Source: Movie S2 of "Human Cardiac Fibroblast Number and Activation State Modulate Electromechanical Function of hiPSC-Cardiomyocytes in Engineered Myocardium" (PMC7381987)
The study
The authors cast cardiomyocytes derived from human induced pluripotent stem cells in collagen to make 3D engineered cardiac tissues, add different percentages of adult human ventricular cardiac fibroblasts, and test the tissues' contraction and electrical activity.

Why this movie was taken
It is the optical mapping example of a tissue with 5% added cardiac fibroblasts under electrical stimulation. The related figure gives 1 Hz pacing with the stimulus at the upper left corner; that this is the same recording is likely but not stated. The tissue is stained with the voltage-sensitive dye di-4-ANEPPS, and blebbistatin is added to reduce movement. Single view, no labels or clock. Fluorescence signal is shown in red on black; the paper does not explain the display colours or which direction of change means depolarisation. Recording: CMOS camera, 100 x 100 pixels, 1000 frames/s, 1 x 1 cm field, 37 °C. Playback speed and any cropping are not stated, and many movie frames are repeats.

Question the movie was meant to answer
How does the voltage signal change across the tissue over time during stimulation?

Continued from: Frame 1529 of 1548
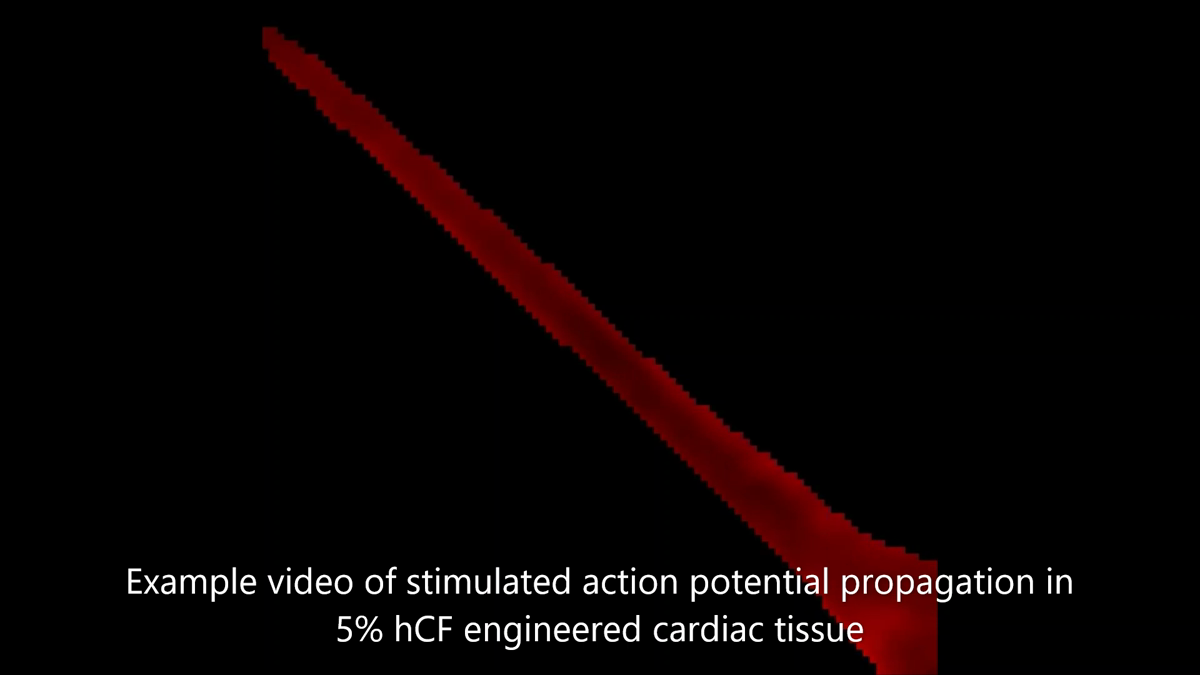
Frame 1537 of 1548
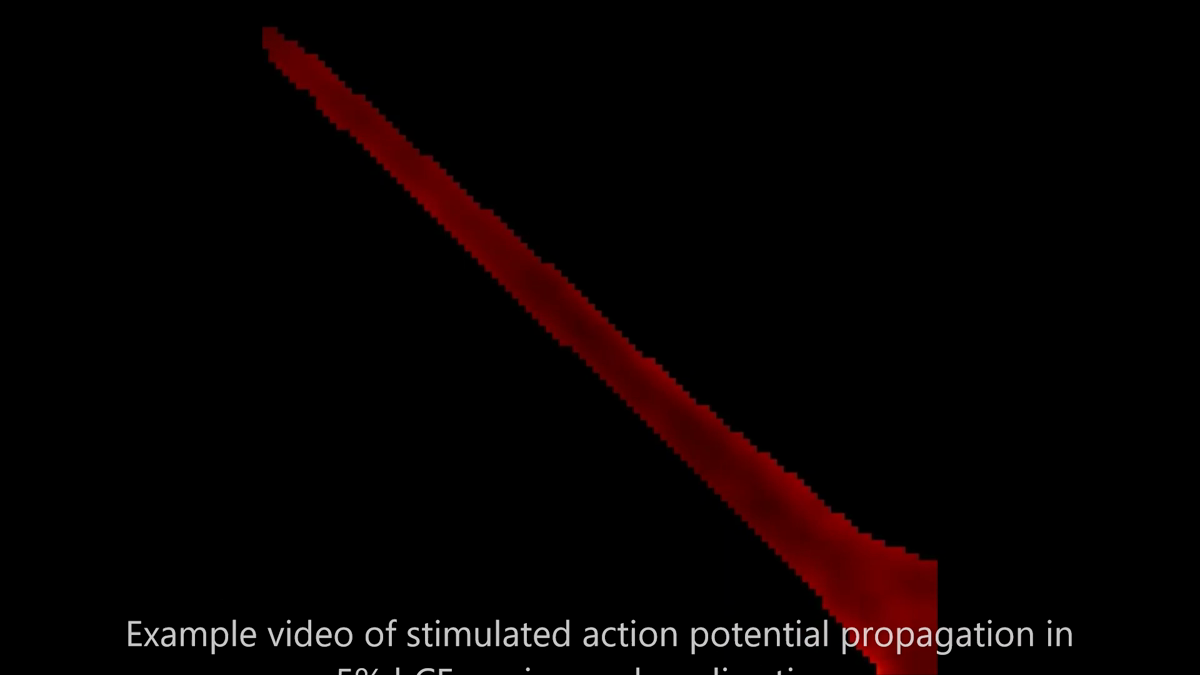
The cardiomyocytes remain in diastole, with no new upstroke at the narrow tip and no front anywhere along the strip. The di-4-ANEPPS signal stays low. The flared end still sits slightly above the neck and does not fall clearly over these few frames, which fits the standing baseline or motion effect better than unfinished recovery, although so short an interval is weak evidence.

One flank of the neck and mid-strip stays a little stronger while its intensity flickers, without recruiting the full width, so nothing here suggests local excitation.

The interval is a weak test of stability: if movie frames average 1 ms, it lasts under 10 ms, in which a wave at the earlier rough speed would cover less than a millimetre. At the spacing of the first two beats, the next would fall well after the movie ends, so the present silence is expected of a paced tissue and says nothing about failed capture. Sodium channels in the flared end, the last to repolarise, are probably still finishing their recovery.

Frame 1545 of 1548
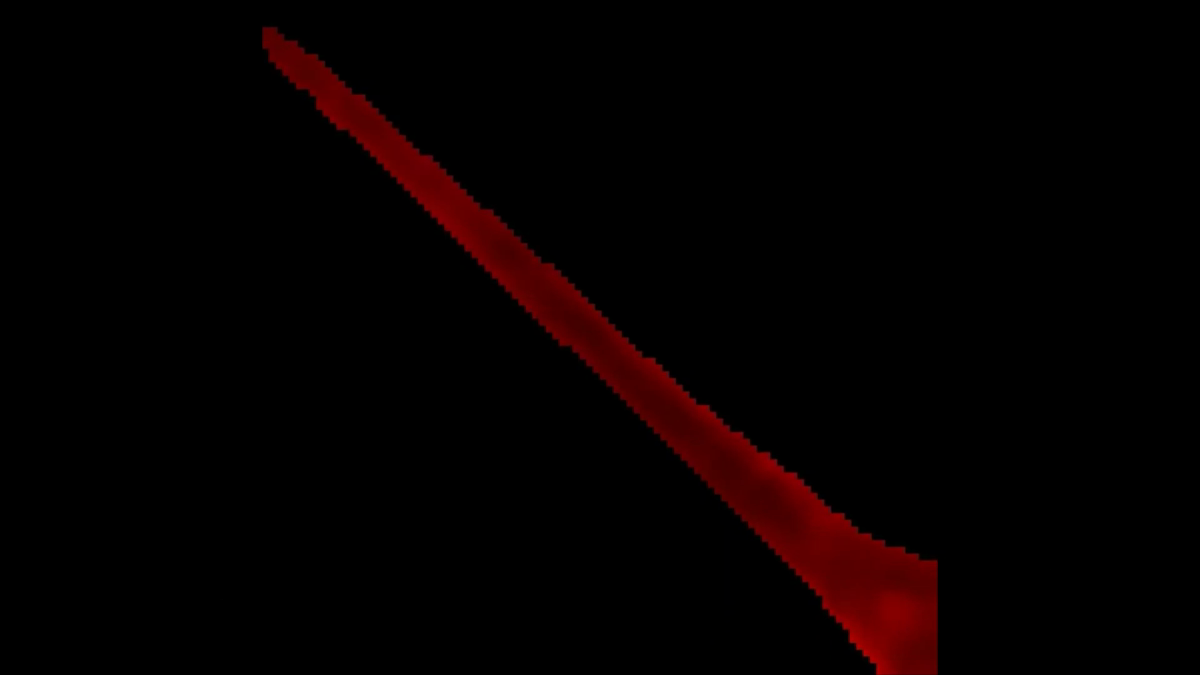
The cardiomyocytes stay in diastole, with no front entering from the narrow tip and no real change along the strip. The slightly raised di-4-ANEPPS signal in the flared end is patchy: much of that tissue now looks about as low as the neck, while one edge and a small interior patch stay brighter. A whole region still repolarising through gap junctions should look smoother, so this leans toward baseline or motion effects rather than late recovery, although a few milliseconds cannot settle it.

The patch does not recruit its neighbours, and neither do the shifting spots along the neck's stronger flank, so none behaves like an ectopic focus. The movie therefore closes on resting tissue, with its sodium channels probably regaining availability, after two beats that crossed the strip in the same direction and recovered in the same order.

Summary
Human iPSC-derived cardiomyocytes, mixed with 5% added fibroblasts, work here as one excitable strip. In such tissue, sodium current, probably helped by calcium current, and gap-junction current advance the front, calcium current sustains the plateau, and potassium currents restore rest. None of these is measured here; the movie shows only the di-4-ANEPPS signal.

The tissue rests at frames 1–29. The first action potential enters at the narrow tip, where the strip leaves the camera's field, and has covered about a third of the strip by frame 89, passing mid-strip by 133 and filling the neck by 173. It slows to about half speed in the flared end, then the whole visible strip is briefly depolarised together. Repolarisation follows the same order: the tip is near rest at frame 301, and the flared end recovers after 417 and before 613. Diastole lasts beyond frame 1005 without a propagated spontaneous beat. A second wave appears by 1097, fills the neck by 1181, slows in the flared end again, repolarises the tip by 1333 and leaves the strip near rest by 1529. The beats are almost exactly 1,000 frames apart, as 1 Hz pacing would give at 1 ms per frame.

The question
During stimulation, the voltage signal rises in sequence from the narrow tip to the flared end, stays high, then falls in the same order. Frames 89, 133 and 173 show the first activation, and 301–417 its recovery; 1097–1181 and 1333–1529 repeat this. The movie answers the question clearly for sequence and repeatability: both waves cross without visible block or re-entry. It answers only partly for mechanism. The caption says the tissue is stimulated, but no stimulus marker is visible, and the origin may lie just outside the field. With no matched tissue, it cannot show whether fibroblasts changed conduction or action potential duration. The paper's 15% example beats spontaneously from mid-strip, so differences from it cannot be assigned to fibroblasts.

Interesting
The wave runs at about 8 cm/s from tip to neck in both beats, if movie frames are 1 ms and outline steps 0.1 mm, then at roughly 4–6 cm/s in the flared end (after frames 173 and 1181). Sudden widening probably loads the excited cells; looser coupling near the anchor is possible. Confidence is high that it slows, lower for the values, since the caption hides part of the flared end. Test by pacing from that end, mapping cell alignment and connexin, and partial sodium-channel and gap-junction block.

Action potential duration varies along the strip and repeats between beats: to 80% recovery, about 260 ms in the narrow half, 235–245 ms in the neck and 270 ms in the far flared end (frames 369–417, 1381–1457). Recovery therefore crosses the neck about twice as fast as excitation, and late activation explains only about half of the flared end's lag. Confidence is moderate, because motion may distort the recovery signal. Test with ratiometric imaging, microelectrodes and fibroblast staining.

Peak signal often trails the front (frames 173, 1097, 1145), perhaps because calcium current adds a slower depolarisation. Confidence is low: optical averaging slows upstrokes in other hearts [PMC6798176], and fixed bright spots shift the apparent peak. Test with microelectrodes and calcium-channel block.

